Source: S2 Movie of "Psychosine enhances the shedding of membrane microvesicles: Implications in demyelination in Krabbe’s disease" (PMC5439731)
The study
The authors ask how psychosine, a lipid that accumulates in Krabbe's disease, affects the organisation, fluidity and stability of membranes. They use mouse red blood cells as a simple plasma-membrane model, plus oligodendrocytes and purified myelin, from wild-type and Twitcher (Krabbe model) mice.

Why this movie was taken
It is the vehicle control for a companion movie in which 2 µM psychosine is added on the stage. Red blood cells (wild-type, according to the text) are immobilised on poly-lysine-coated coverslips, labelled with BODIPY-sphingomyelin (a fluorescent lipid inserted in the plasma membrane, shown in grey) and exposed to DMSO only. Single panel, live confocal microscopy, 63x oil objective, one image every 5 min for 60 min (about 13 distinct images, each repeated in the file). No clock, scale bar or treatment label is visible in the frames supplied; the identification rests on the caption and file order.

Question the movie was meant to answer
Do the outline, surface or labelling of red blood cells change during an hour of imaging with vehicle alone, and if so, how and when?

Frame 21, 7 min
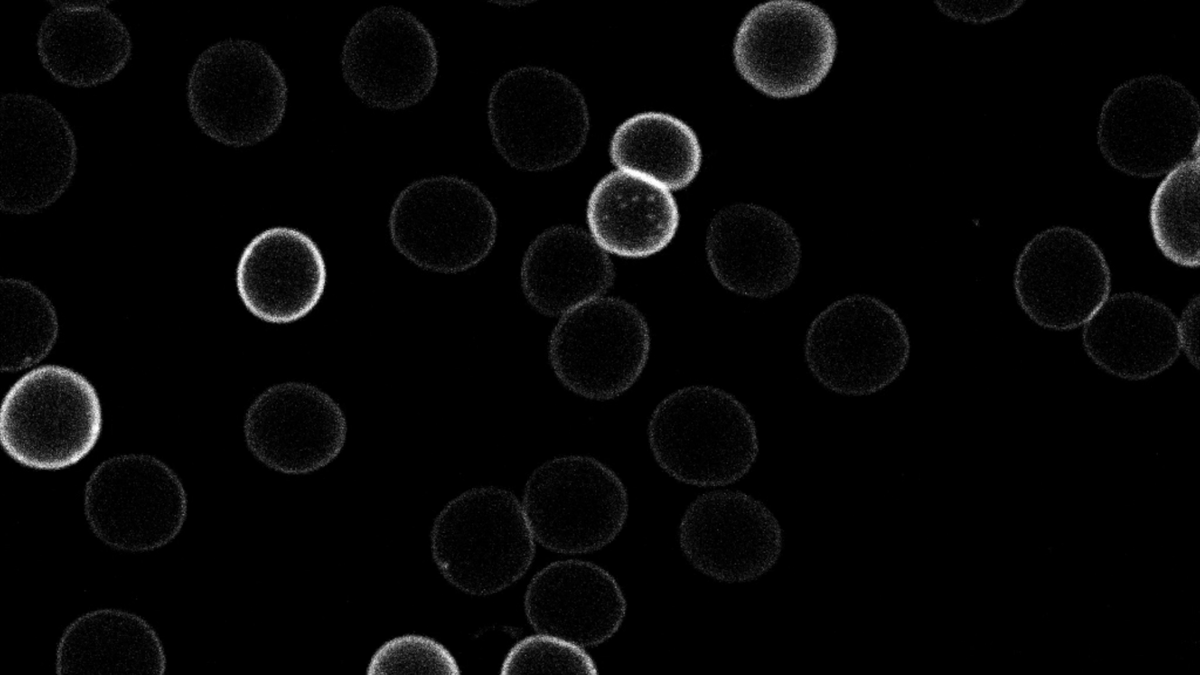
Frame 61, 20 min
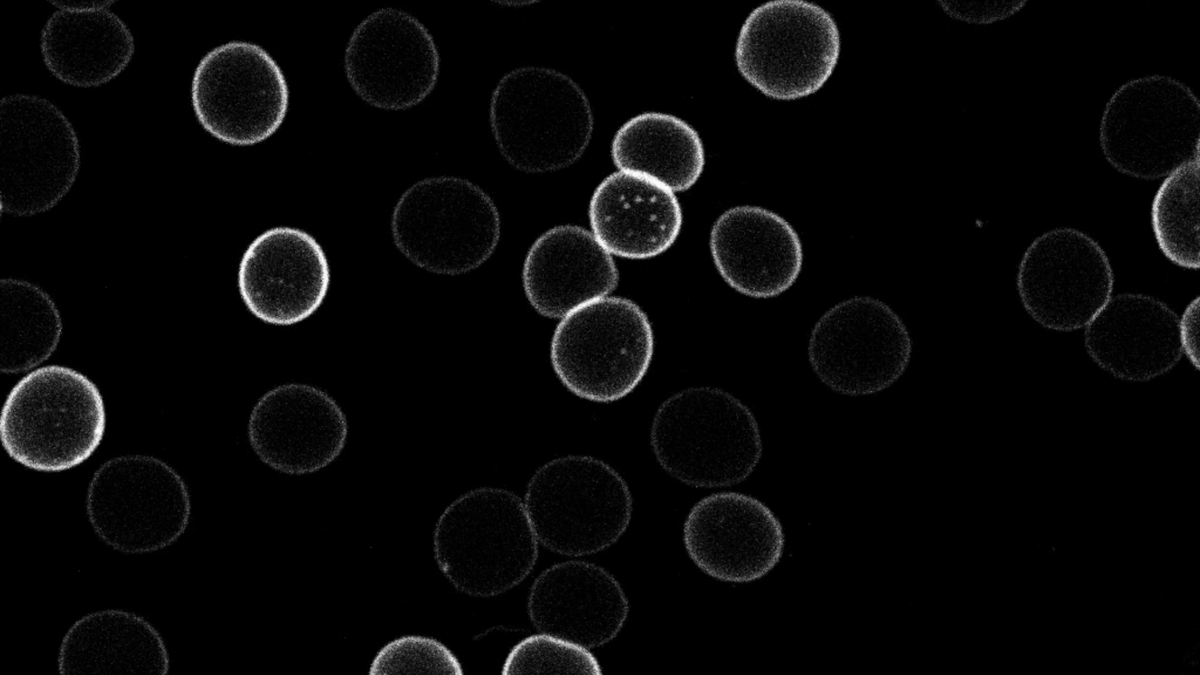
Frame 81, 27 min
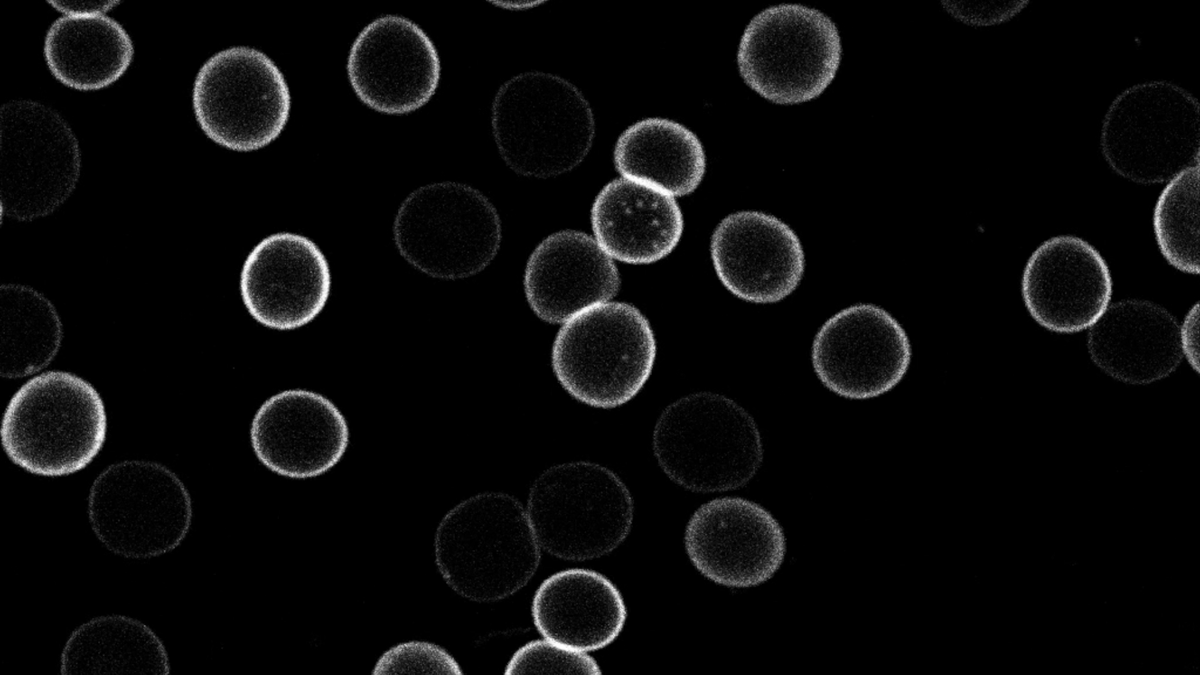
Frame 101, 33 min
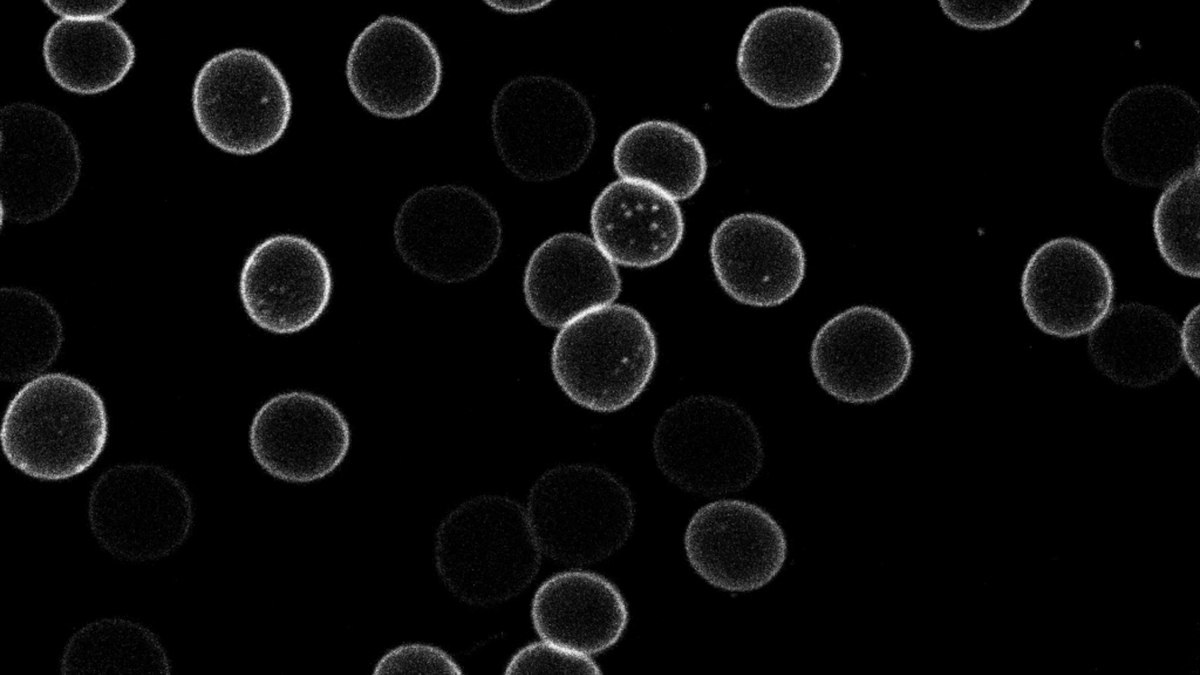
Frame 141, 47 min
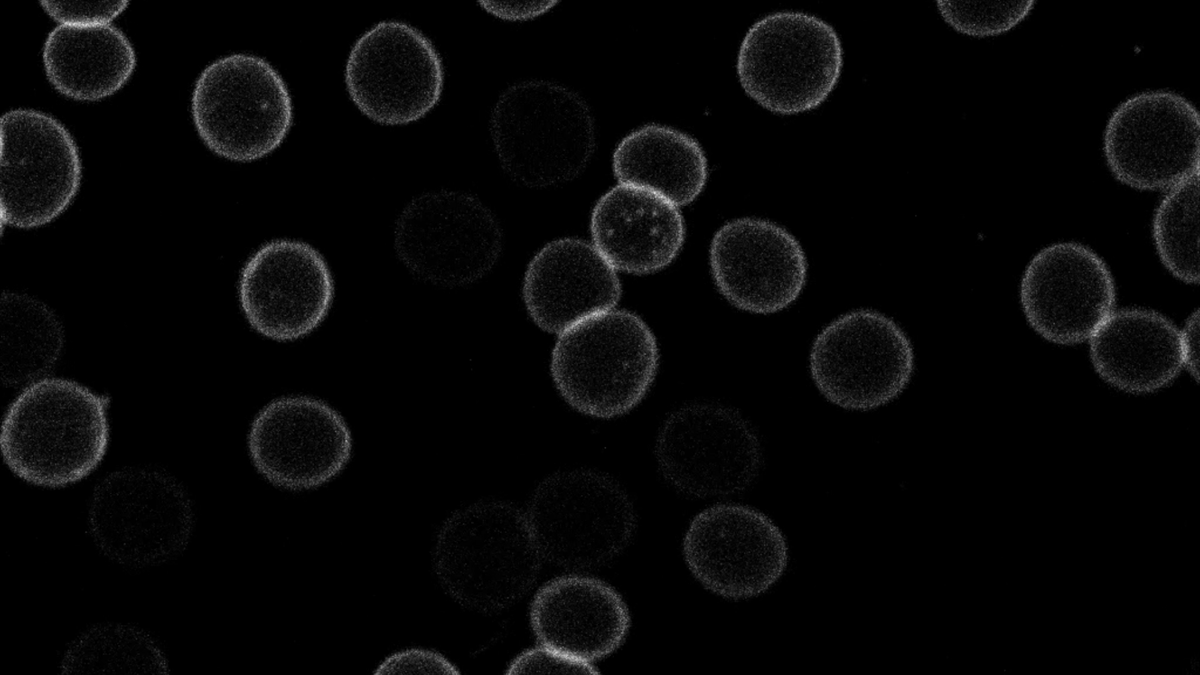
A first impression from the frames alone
Late switchers reach only about the already faded brightness of early switchers. Seen: cells that switch in the second image have very strong rims, which then fade. Cells that switch in the last two images come up about as bright as those faded rims or somewhat weaker, not as bright as the early switchers were at first. Inference: switching probably reveals a pool of probe that was already in the membrane and was bleaching while the cell was still dim. That favours relief of quenching over fresh uptake. A depleted supply of free probe, or focus differences, could give the same trend. This comparison can separate the two leading explanations without a new label.

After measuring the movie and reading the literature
Late-brightening red cells match early ones' faded rims
In a control movie, four red blood cells that suddenly brightened late came up about as bright as six early ones had by then become, or dimmer, but the movie cannot show whether their dye had been bleaching while they were still dim.

Whether late-brightening cells had been bleaching while dim cannot be settled from this movie. It needs haemoglobin, lifetime or washout measurements, and the pixel test that can be run gives mixed answers.

In the vehicle control, red cells labelled with BODIPY-sphingomyelin jump from dim to bright one after another: 22 of 26 tracked cells, by 2.4 to 6.4 fold between consecutive images. The brightness order the first reader saw is there. Six cells that switch in image 2 peak at 130-212 grey levels (median about 181); eleven that switch in images 4/5 have a median of 136; four that switch in images 8/9 reach 82-144. Three of the four late cells stay below the lowest early peak. In image 9 late cells stand at 0.85 of early ones by rim, a difference that is not significant. The late group is small, the file has ten distinct images, and black is clipped.

The reader inferred a hidden pool bleaching in parallel. By rim, cells still dim do fade about as much as bright ones (images 3 to 7: 0.58, n=8, against 0.71), which fits. By interior they do not fade (images 5 to 7: 1.06 against 0.74, p=0.001), which does not fit. Totals lie between. Image 8 dims every class and image 9 rebounds, so focus contributes. In image 5, fresh switchers are already at 0.77 of early cells that had not yet faded (p=0.06), so bleaching is unlikely to be the whole cause.

The psychosine movie offers one late switcher, cut by the frame. Before switching it did not lose signal, while 28 of 29 other segments fell to 0.61-0.85. After switching it is brighter than one neighbour by peak rim (132 v 75) but equal by ring percentile (53 v 53). Its last five images are a replay, so this is one event.

Relief of quenching remains the likeliest cause of the jump, on other grounds: probe was washed off, jumps are abrupt, and haemoglobin is a documented quencher of green dyes in red cells. Lysis or haemoglobin loss was not imaged and is inference. Depleted residual probe is less likely but not excluded.

The paper's passages and figures that I viewed do not report the brightening. The nearest opened paper, PMC2582953, has the quenching physics; what is left is stepwise brightening of a membrane probe. The comparison proposed as decisive is not decisive here.

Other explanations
Depleted free probe (about 10-15%): predicts weaker late jumps, as seen. Against: washout after labelling and no bright background (median 0, but clipped). Transfer of residual probe is not excluded; no washout test exists.
Focus/display as main cause of the fade and trend (about 35%): image 8 dips and image 9 rebounds in all classes. Against as a full account: early and middle cells differ within image 5, although p=0.06, and early cells decline more than middle ones from image 6 to 10 (medians about 0.74 v 0.84, p=0.01), which suggests some true bleaching in bright cells.
More probe makes cells switch sooner (about 15%): would make early cells brightest. Against: first-image rim does not predict switch image (rho 0.05, p=0.82) or peak (rho 0.27, p=0.23; n=21), though a quenched rim is a poor measure of load.
Self-quenching relief or lipid scrambling instead of haemoglobin loss (about 10-15%): not separable here.
These causes can overlap, so the figures do not sum to 100%.

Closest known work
Nearest opened: PMC2582953. Haemoglobin quenches calcein in red cells by energy transfer; lifetime about 4 ns without haemoglobin, 250 ps in intact cells. Same: a green dye kept dim by haemoglobin. Differs: cytosolic dye and lifetime imaging. Left as new: stepwise single-cell brightening of a membrane lipid probe during routine imaging, with haemoglobin loss not measured.
PMC3046177 (opened): BODIPY-SM in erythrocytes and CHO cells, similar labelling; no stepwise brightening in the passages read.
PMC5487352 (opened): BODIPY-SM in red cells on poly-lysine, bulk haemoglobin release; no single-cell brightening in the passages read.
PMC12625480, PMC11687203 (abstract openings only): ghost cells for fluorescent lysis detection, a different principle.
Searches: checks.

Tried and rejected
My first draft said dim cells fade less than bright ones; a fuller comparison over 12 intervals and three measures showed that for interior signal only, so it is withdrawn as a finding. It also used the S1 switcher as a clear counterexample; other measures make that uncertain. Stepwise shrinkage as a lysis marker: 0.977, p=0.07. Fold over contemporaneous dim cells: 6.3, 3.5, 5.1, 4.9, 3.5, 3.2, no clean trend. First-image brightness predicting switch time: no. Cells 3, 8, 20, 22, 31, 32, 33 excluded (edge or poor tracking); never-switched cell 29 left out of a check because its segmentation changes. A script printed nothing and was rerun. Early S1 boxes and some S1 positions missed cells; a check replaced them with a segmentation.

